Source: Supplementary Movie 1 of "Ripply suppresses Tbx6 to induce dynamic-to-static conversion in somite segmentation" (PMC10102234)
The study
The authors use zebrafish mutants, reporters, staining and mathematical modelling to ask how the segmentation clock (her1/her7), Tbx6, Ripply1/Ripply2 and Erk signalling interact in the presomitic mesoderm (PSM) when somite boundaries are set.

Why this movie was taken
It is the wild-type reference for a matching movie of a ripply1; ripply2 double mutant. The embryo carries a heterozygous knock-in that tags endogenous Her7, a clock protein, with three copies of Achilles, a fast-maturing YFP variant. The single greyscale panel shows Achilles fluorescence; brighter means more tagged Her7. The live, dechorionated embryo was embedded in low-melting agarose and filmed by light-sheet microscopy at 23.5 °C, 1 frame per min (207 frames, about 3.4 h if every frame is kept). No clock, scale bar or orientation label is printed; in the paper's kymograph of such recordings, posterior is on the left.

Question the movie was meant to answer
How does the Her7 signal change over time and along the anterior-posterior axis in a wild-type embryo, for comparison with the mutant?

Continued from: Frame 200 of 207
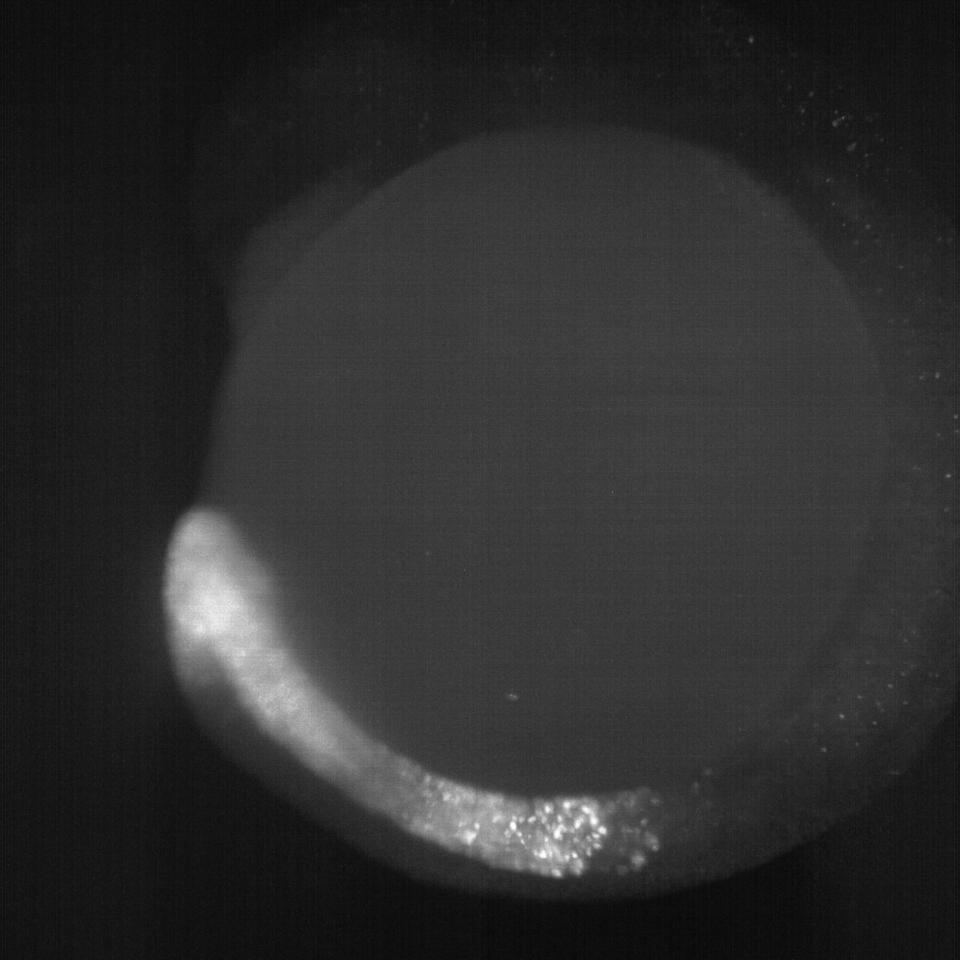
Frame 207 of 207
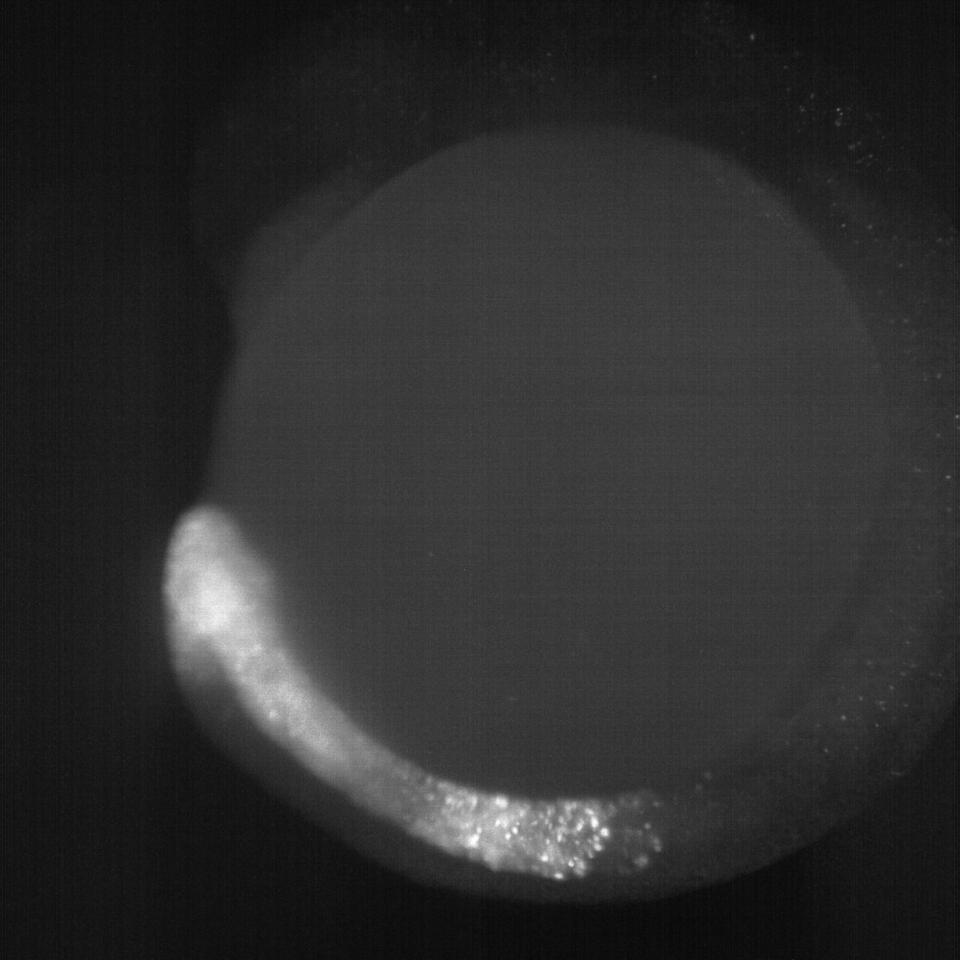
The clock brings the handover close to completion: the arriving band keeps gaining Her7 while the front band loses it. Nuclei in the arriving band brighten and its strongest part moves forward against the front band, which stays in place and opens into bright nuclei around dark ones. The arriving band overtakes the front band in overall signal around frames 202–203 and is about a quarter brighter by the end, although single front nuclei remain as bright. Clearance therefore probably outpaces synthesis in the front cells before the next wave has fully peaked. The weak mosaic ahead dims further without a new peak.

Behind a dim gap, the posterior PSM gains Her7 slightly and a few nuclei become distinct, probably the following cycle building. The base of the tailbud levels off at its highest signal of the movie, while the tip still rises, as at the crest of a tailbud cycle.

The layout now best matches frame 168, 39 frames earlier, supporting a cycle of about 40 min. Across the movie, wild-type waves move forward, stall and are cleared, stepping the Her7 limit tailward. Ripply's part in that clearance needs the mutant to test.

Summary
The segmentation clock makes PSM cells raise and lower Her7 in sequence, so waves of expression run forward and end where cells leave the oscillating state. From other work, Her1/Her7 repress their own genes, Delta-Notch synchronises neighbours, and Ripply with Tbx6 helps end expression anteriorly.

Over about 206 min (if every frame is kept), diffuse mid-PSM signal repeatedly gathers into a band that advances, tightens, brightens and nearly stops. Its cells then lose Her7 unevenly, passing through a mosaic to a few weak nuclei with no visible new peak. I count about five completed handovers and a sixth nearly complete at frame 207. Successive front bands are brightest near frames 31, 65, 100, 140 and 180, and matched layouts recur after 37–41 frames, so a cycle takes roughly 35–40 min. That is close to the roughly 35 min expected at this temperature from a published fit (PMC8821593). Each handover moves the front limit of Her7 tailward.

The tailbud cycles too, with shallow troughs near frames 18, 60, 100, 140 and 180, about 40 min apart. It then brightens strongly to its highest level at the end. Its tip extends along the yolk, slowing near the end.

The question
In the mid and anterior PSM, this movie answers clearly: Her7 rises and falls in waves that travel forward, narrow, stall and are cleared. Frames 1–44 show waves advancing, frames 96–148 show one arriving, arresting and fading as the next forms, and frames 168–207 show a full cycle. Her7 is brightest just before clearance, with a steep anterior edge, and cleared tissue stays off. Followed in place, PSM tissue peaks about every 60 min anteriorly against 40 min in the tailbud, which shows the slowing directly. Slowing with rising peaks is also known for Her1 in single cells (PMC11643631).

In the tailbud the rhythm is clear but its amplitude is not, because signal from thick tissue blends. Drift and curvature also complicate tracking.

In the matching ripply1; ripply2 mutant movie, waves still run forward, but Her7-positive cells persist over a long anterior stretch whose front limit does not step tailward. With one embryo each, this supports a need for Ripply1/2 in clearance. No somite boundaries are resolved here.

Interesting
1. Her7-positive PSM shortens by roughly 15–20% between frames 1 and 207, although the tail extends: the front limit retreats about twice as far as the tip advances. PSM shortening is known in zebrafish and is thought to speed segment formation by a Doppler effect (PMC5497808). I am fairly sure of the shortening, less of its exact size, because tail curvature affects projected length. Three-dimensional tracking along the axis, with a Tbx6 or Erk reporter, would test the cause.

2. Neighbouring cells lose Her7 at different times, leaving bright nuclei beside dark ones (frames 122, 174, 207). The mosaic is clear; its cause is not. Cells could differ in clock phase, Ripply onset or protein turnover, or lie at different depths. Single-nucleus tracking with a Ripply reporter, and reduced Notch signalling, could separate these.

3. The tailbud swings by only about a tenth of its signal in most cycles, far less than the front bands. Low, noisy oscillations in single tailbud cells, as reported for Her1 (PMC11643631), or blending through thick tissue could explain this; both probably contribute. The larger rise after frame 180 could be a stronger cycle or thickening of the tail. Single-nucleus traces from thin optical sections would decide.

